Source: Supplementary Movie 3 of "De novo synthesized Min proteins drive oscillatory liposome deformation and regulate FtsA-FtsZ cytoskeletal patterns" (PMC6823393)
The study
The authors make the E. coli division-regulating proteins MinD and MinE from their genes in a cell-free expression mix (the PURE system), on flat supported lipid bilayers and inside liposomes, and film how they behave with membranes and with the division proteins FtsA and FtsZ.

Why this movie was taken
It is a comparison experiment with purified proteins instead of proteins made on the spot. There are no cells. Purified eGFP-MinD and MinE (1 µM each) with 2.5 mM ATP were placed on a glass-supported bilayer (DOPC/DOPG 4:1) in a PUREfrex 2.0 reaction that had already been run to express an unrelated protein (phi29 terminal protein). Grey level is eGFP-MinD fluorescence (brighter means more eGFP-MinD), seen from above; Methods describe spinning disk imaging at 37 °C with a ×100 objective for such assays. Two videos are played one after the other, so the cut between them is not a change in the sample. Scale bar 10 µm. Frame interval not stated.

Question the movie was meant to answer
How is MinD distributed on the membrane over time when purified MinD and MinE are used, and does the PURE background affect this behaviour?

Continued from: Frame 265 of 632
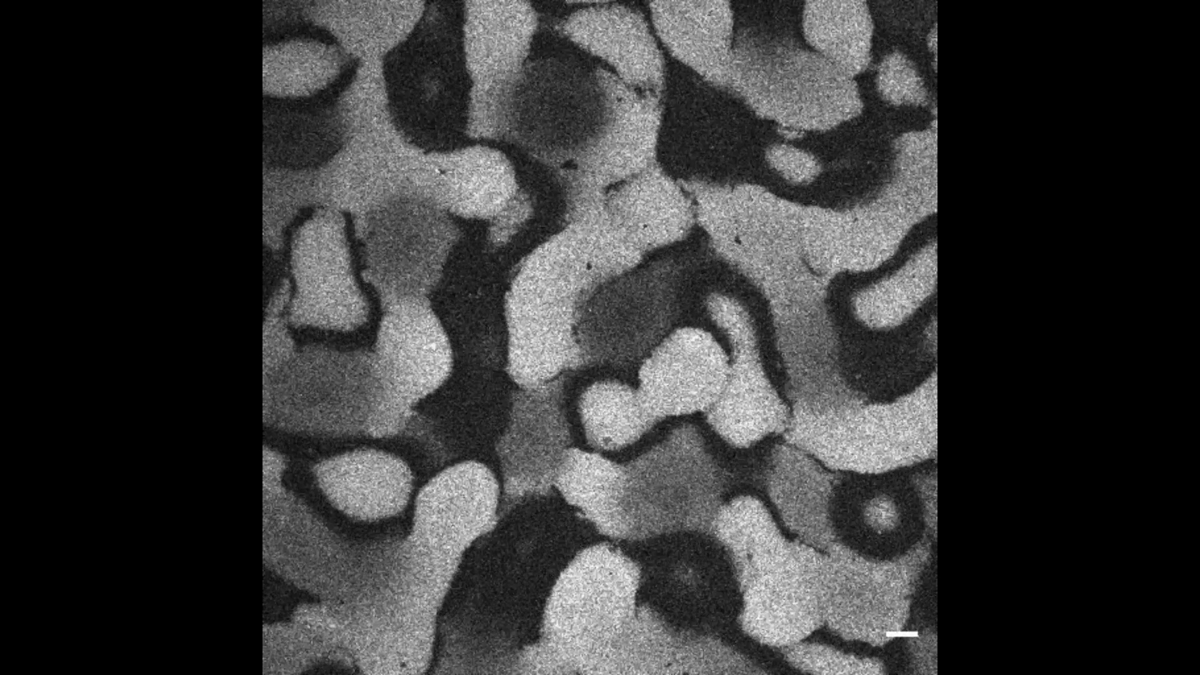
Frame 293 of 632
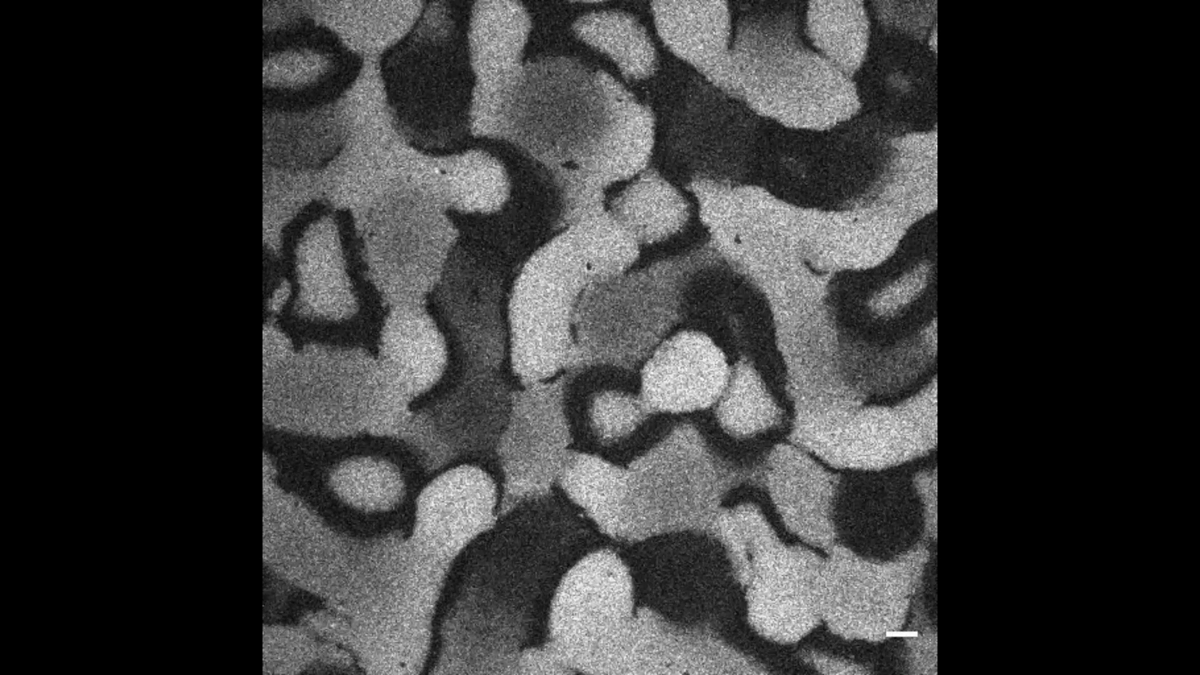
MinE has now probably removed most of the older right arm. Its tip narrows to a thin sliver, which then dims across its width and vanishes, leaving a wedge-shaped island at the base. The younger central patch beside it stays round and dense despite bare membrane along that side, strengthening the idea that release depends on how long MinD has been bound as well as on an exposed edge. The round lobe on its other side shrinks and its neck narrows.

A second age boundary meets the same fate: above the ring's former place, the thin line along the patch that refilled early, below the old large upper patch, opens into a channel and leaves that older patch a nearly isolated island, while the later-loaded MinD above it holds. Remnants near the upper and lower right vanish or are reduced to a trace.

MinD meanwhile thickens in the hole above the central patch, but the arm's newly cleared track stays bare, so one continuous opening holds both loading and probably refractory membrane. Haze also rises along the long gap left of the ring's former place and in the upper-right hole, sparing channels beside retreating edges. With the central island dense again, the map is now swinging back toward its arrangement at the start, as expected of a standing wave, though the match is still only partial.

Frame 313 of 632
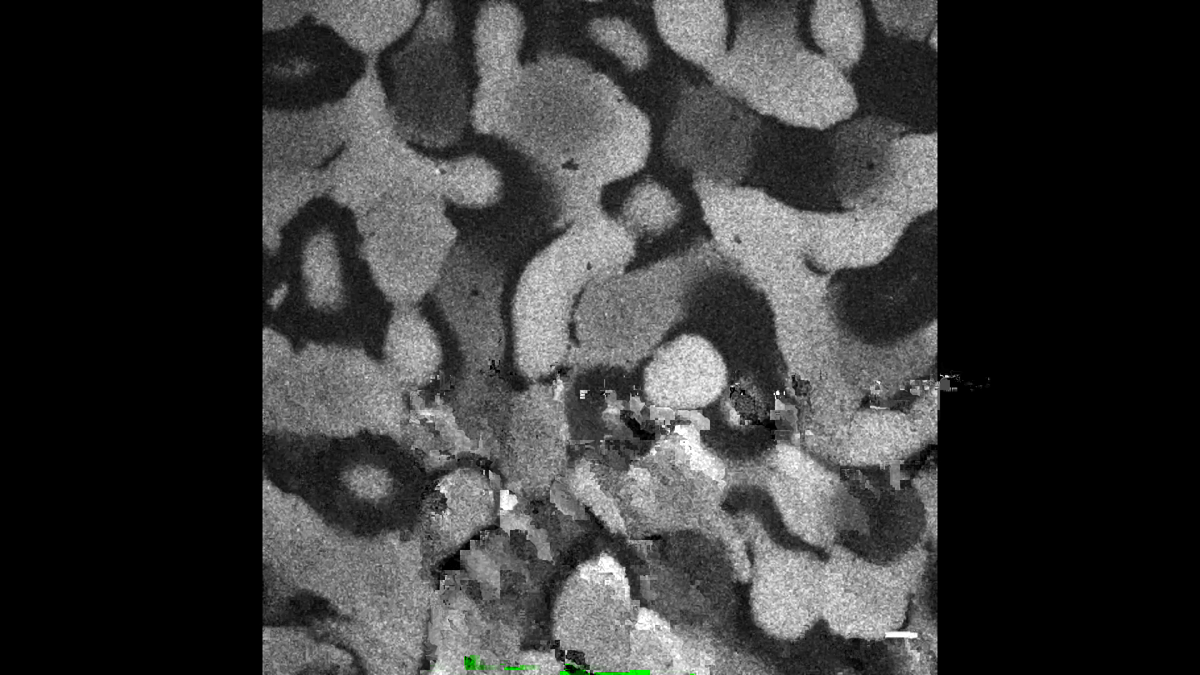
MinE probably keeps clearing the older MinD islands while MinD reloads earlier holes, so the local alternation continues. Before a video decoding fault scrambles the lower centre, the wedge-shaped island left by the old right arm and the round lobe beside the central patch are both still shrinking, while the younger central patch stays round and dense; the jagged texture after that is not membrane rearrangement, so their final fate cannot be read. Elsewhere, the remnant in the right-hand hole fades to almost nothing, the upper-left oval to a faint trace, and the island cut off above the ring's former place shrinks and dims together.

The upper-right gap shows how the delay works. Three islands once stood in it; MinD thickens evenly over the sites of the two that vanished earlier, at either end, but the middle site, where the last remnant has just gone, stays bare, with fairly sharp steps between. Each former island's site thus refills as a block, according to when that island was finished off. Lingering MinE could hold such a record, but it would have to act over the whole site rather than point by point. The upper-left hole also gains haze, while the old right arm's track is still bare.

A short dark seam sharpens in the left-hand sheet where a refilling patch meets older MinD, again at an age boundary.

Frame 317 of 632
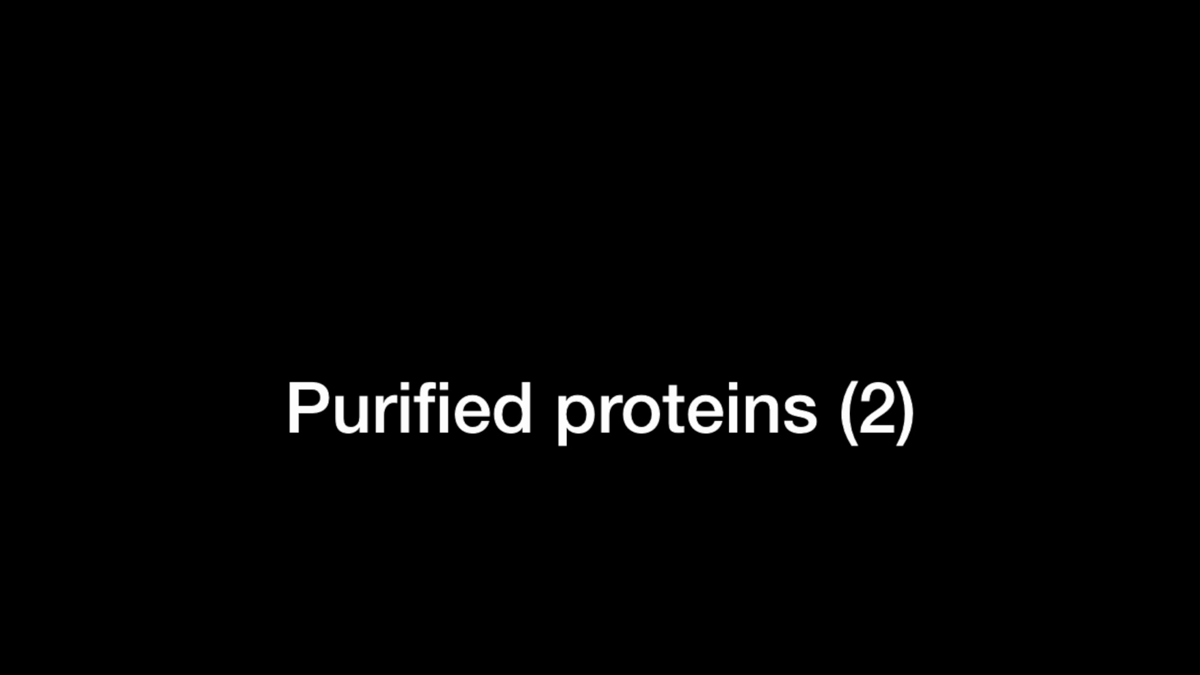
MinD shows no further change before the first recording ends: the last images repeat the same pattern, and the title card then introduces the second recording. The loss of MinD signal is this cut, not a sudden release by MinE.

The first recording closes with the cycle unfinished. Dense islands, half-loaded patches and bare membrane still sit side by side, and ATP was probably not yet limiting. Over the recording the MinD map first inverted and then swung most of the way back toward its starting arrangement, each area filling and emptying close to its own place. MinD and MinE thus formed a standing wave, whose period would be roughly 290–300 frames if the swing continued; the recording is a little shorter than that, so one full cycle is not seen. Standing waves are less common than travelling ones on flat membranes, and in other work the balance between MinD binding and release decides between them (PMC9177070). MinE's part remains inferred because it is unlabelled. Purified MinD and MinE can therefore cycle in the PURE background, but without a matched run in plain buffer this recording cannot say how much PURE alters the pattern. The second recording can show whether this behaviour recurs.

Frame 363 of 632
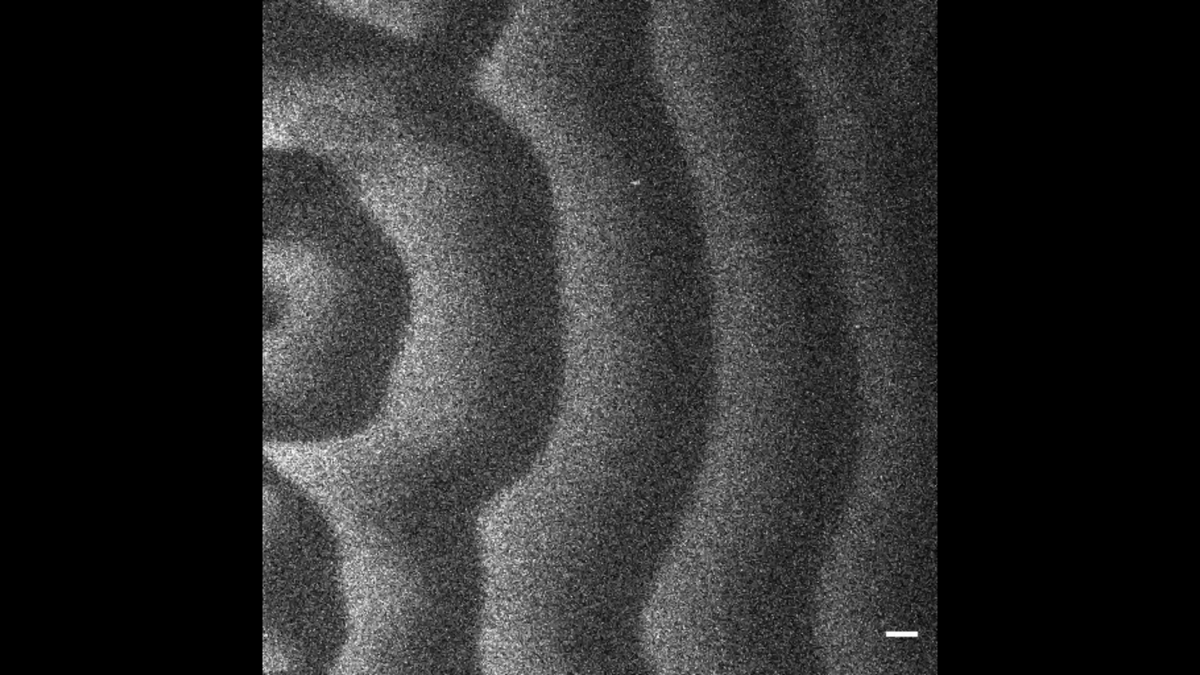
In this second recording the same purified proteins organize into a coordinated wave pattern rather than the patchwork of the first. MinD forms nested, curved bands around a centre at the left edge, spaced roughly 50 µm apart, within the general range of Min waves on bilayers in other studies. Neighbouring membrane is therefore staggered in its cycle in an orderly way, probably coupled by proteins exchanging through the solution just above it. The centre is cut by the edge of the view, so a pulsing source and the core of a spiral cannot be told apart here.

Each band is lopsided: MinD is densest at an abrupt border facing the centre and thins gradually outward. In known Min waves, MinD builds up gradually at the front and is stripped abruptly at the rear, where MinE is concentrated (PMC3854456), so these bands are probably travelling outward. The kinks in the bands would then be where waves from neighbouring sources merge. A single frame of this recording cannot show the motion, and the fainter bands farther out may partly reflect uneven illumination.

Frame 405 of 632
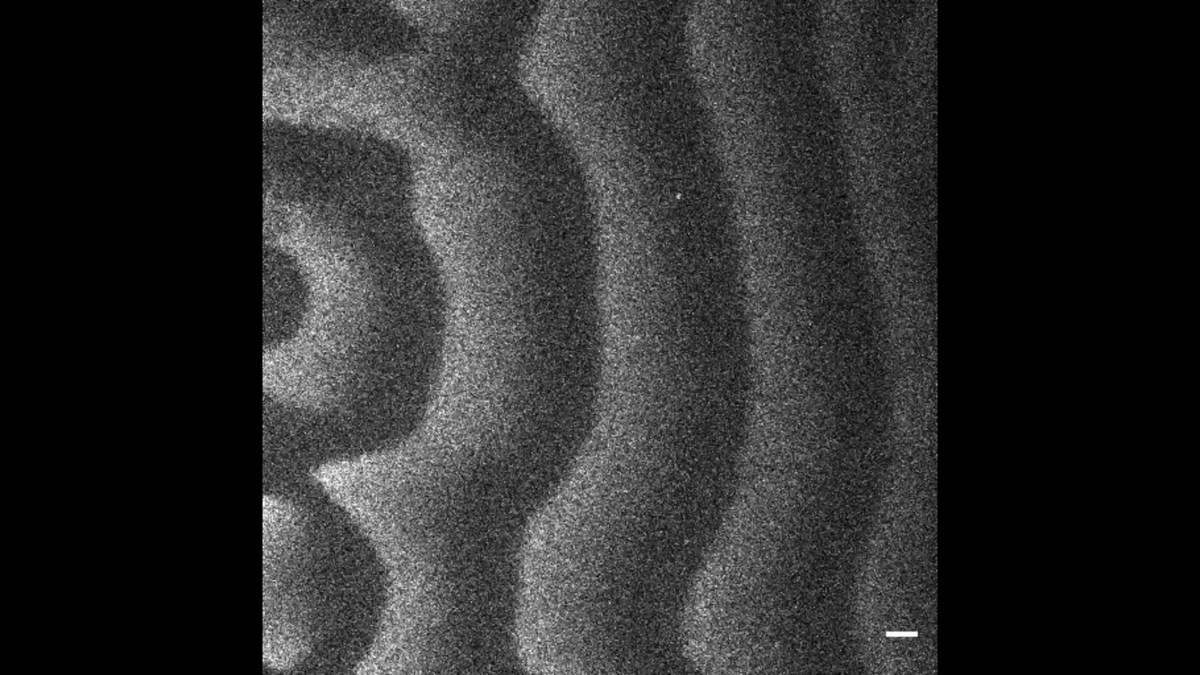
The MinD bands travel outward, which confirms the direction inferred at the last note. Their abrupt inner borders all advance by about 12 µm, nearly a quarter of their spacing, so shape and speed hold steady. Each wave moves by turnover: MinD-ATP loads the membrane ahead, while release at the rear, probably by concentrated MinE, clears it. The MinD-poor core also widens as its surrounding band expands.

Where the waves from this centre and a second one below it meet, they merge rather than cross. The MinD wedge between them is stripped from both sides, its bright tip retreating until the two cleared zones join at the left edge; probably each wave leaves refractory membrane that the other cannot invade. The merged fronts' kinks persist but soften. Inside the lower source's cleared zone MinD is already loading again from the left edge, so this source is preparing its next wave while the central one is still emptying.

Clearance is not perfectly uniform: at the upper side of the central zone the rear border bulges outward faster than its neighbours, leaving a corner. Unlike the first recording, loading and release here advance together in a coordinated wave.

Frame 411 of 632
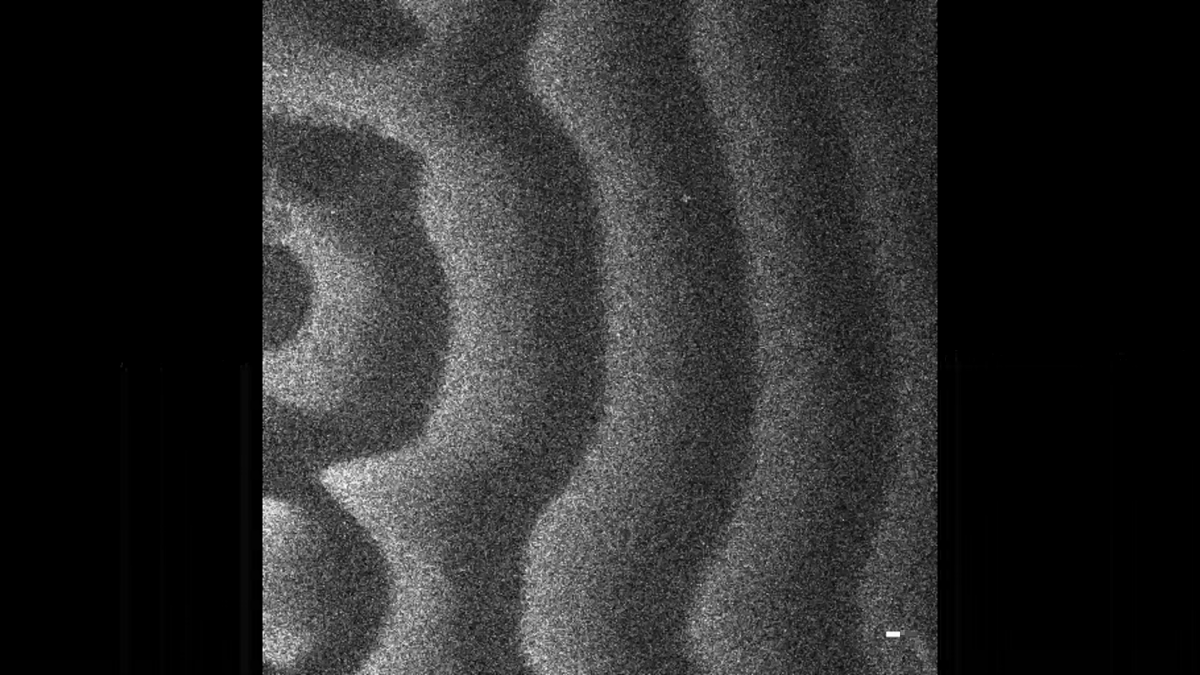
The MinD waves simply continue outward, with each rear border advancing about 2 µm, a small fraction of the spacing. The borders move radially: the MinD-poor core widens, the arc above it shifts upward, and the bands beyond shift outward. This rules out the whole membrane drifting and fits local turnover, with MinD-ATP loading ahead of each band while MinE, probably concentrated at the rear, releases it.

The MinD wedge between the two sources keeps losing its tip by about 3 µm, a little more than the smooth borders move. MinE can probably attack a tip from both sides, so it retreats faster, which would also gradually soften the kinks. The corner above the core persists, however, so this smoothing is slow.

A brief decoding fault affects the lower half, so faint texture there is not evidence of protein changes.

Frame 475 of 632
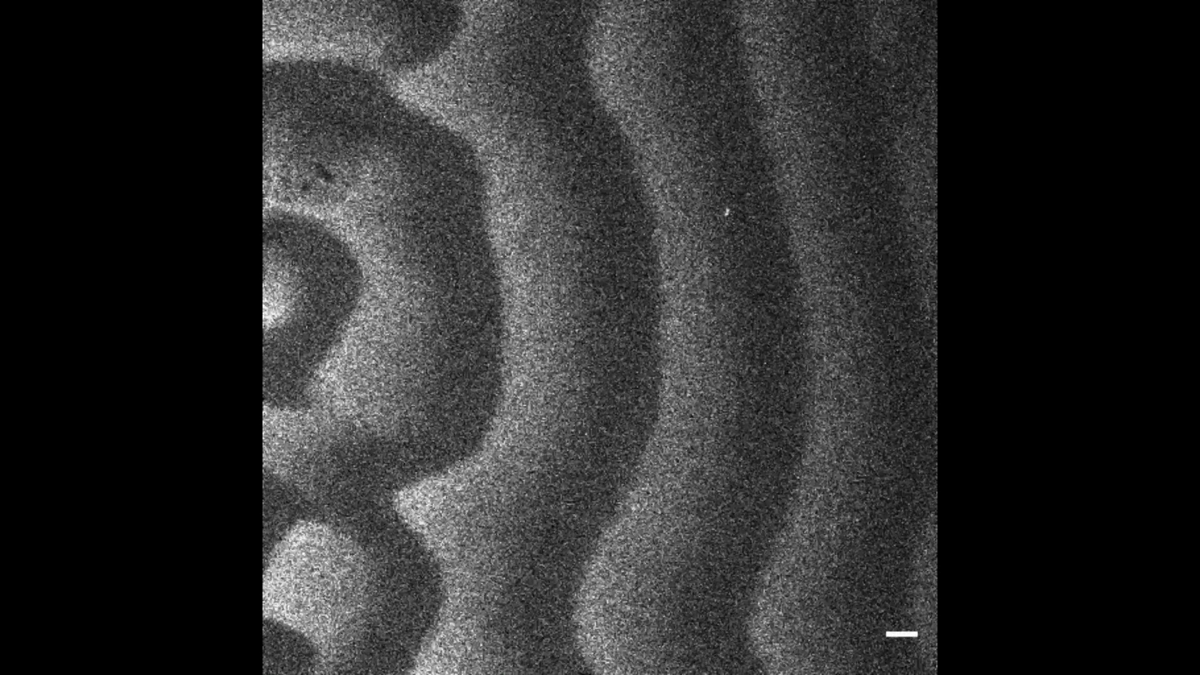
The central source begins a new cycle: MinD reloads the middle of the cleared core while MinE is probably still stripping the band around it. A faint spot near the left edge becomes a bright patch inside a MinD-poor ring. MinD-ATP seems to be landing where membrane has been empty longest, so the source probably renews itself once local MinE has fallen off.

The older bands advance outward by about 17 µm, roughly a third of their spacing, with steady shape, while haze loads ahead of them. The wedge tip between the sources retreats about 24 µm, again faster than the smooth borders, and the corner above the core finally rounds off. Higher up, another MinD-poor zone approaches the central one and nearly pinches through the band between them, another merger in progress.

The lower source runs ahead of the central one. MinD first fills its cleared interior into one even, dense patch; release then hollows this from behind at its bottom left and trims its upper left, turning it into a wave. Part of the gap between the sources gains intermediate MinD, so sources cycle out of step.

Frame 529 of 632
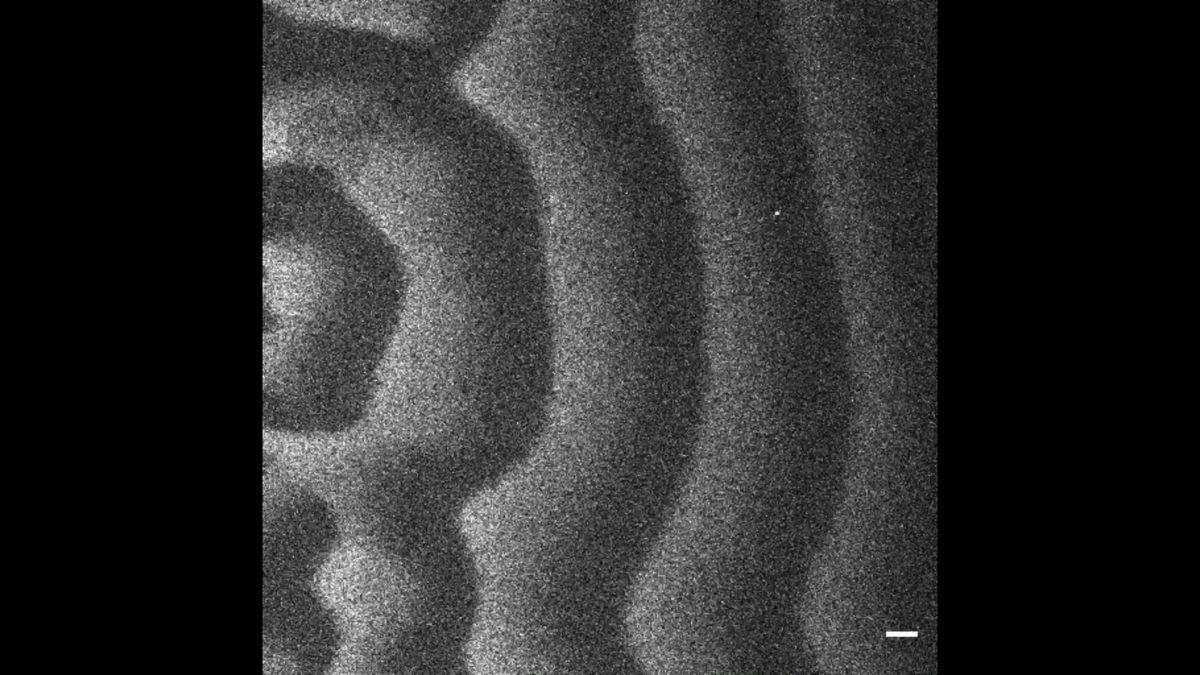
The central source completes its turn from loading to release. The MinD patch spreads inside its MinD-poor ring, then a small hollow opens behind it at the left edge, so MinE is probably starting to release the MinD that landed first. The source thus makes each new wave by repeating this local cycle.

The older bands advance about 15 µm, nearly a third of their spacing. Small dark marks in the band above the core, probably membrane defects, stay put as its rear border reaches them, so turnover rather than bilayer drift moves the waves. One bright speck does travel outward with the wave, perhaps an aggregate pushed by MinD and MinE, as reported for other cargo elsewhere.

Release cuts the upper band's neck early on, completing that merger and leaving a retreating wedge. MinD-poor zones also join behind the lower patch, shaping it into a wave. Ahead of it, MinD reloads the gap and bridges to the central band, so fronts from the two sources fuse.

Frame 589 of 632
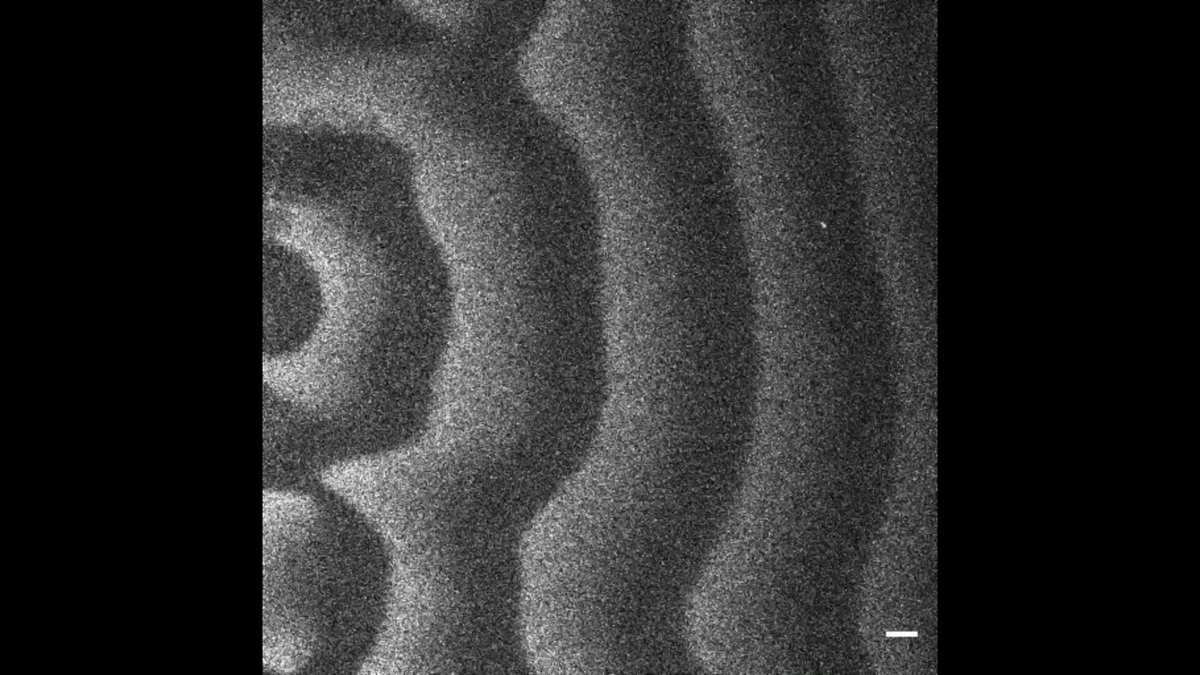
The central source has launched its next wave. Release widens the small hollow behind its MinD patch to roughly 18 µm from the left edge, leaving a ring with a dense, abrupt rear and a thinning outer front, like the older bands. Those bands advance another 15–17 µm, at nearly the same rate per frame as before, so ATP supply and recycling still sustain the cycle.

MinD meanwhile reloads the lower source's cleared interior. Some loads directly beside the old neck joining the two sources, and a MinD-poor seam then opens between them. The older neck retreats as a wedge while the new MinD persists and brightens. This matches the age-dependent release of the first recording, probably because MinE had accumulated on the older side.

The lower source's bulge smooths into an arc continuous with the central band. The bright speck again keeps pace with its trough, consistent with a carried aggregate, although its identity remains unknown.

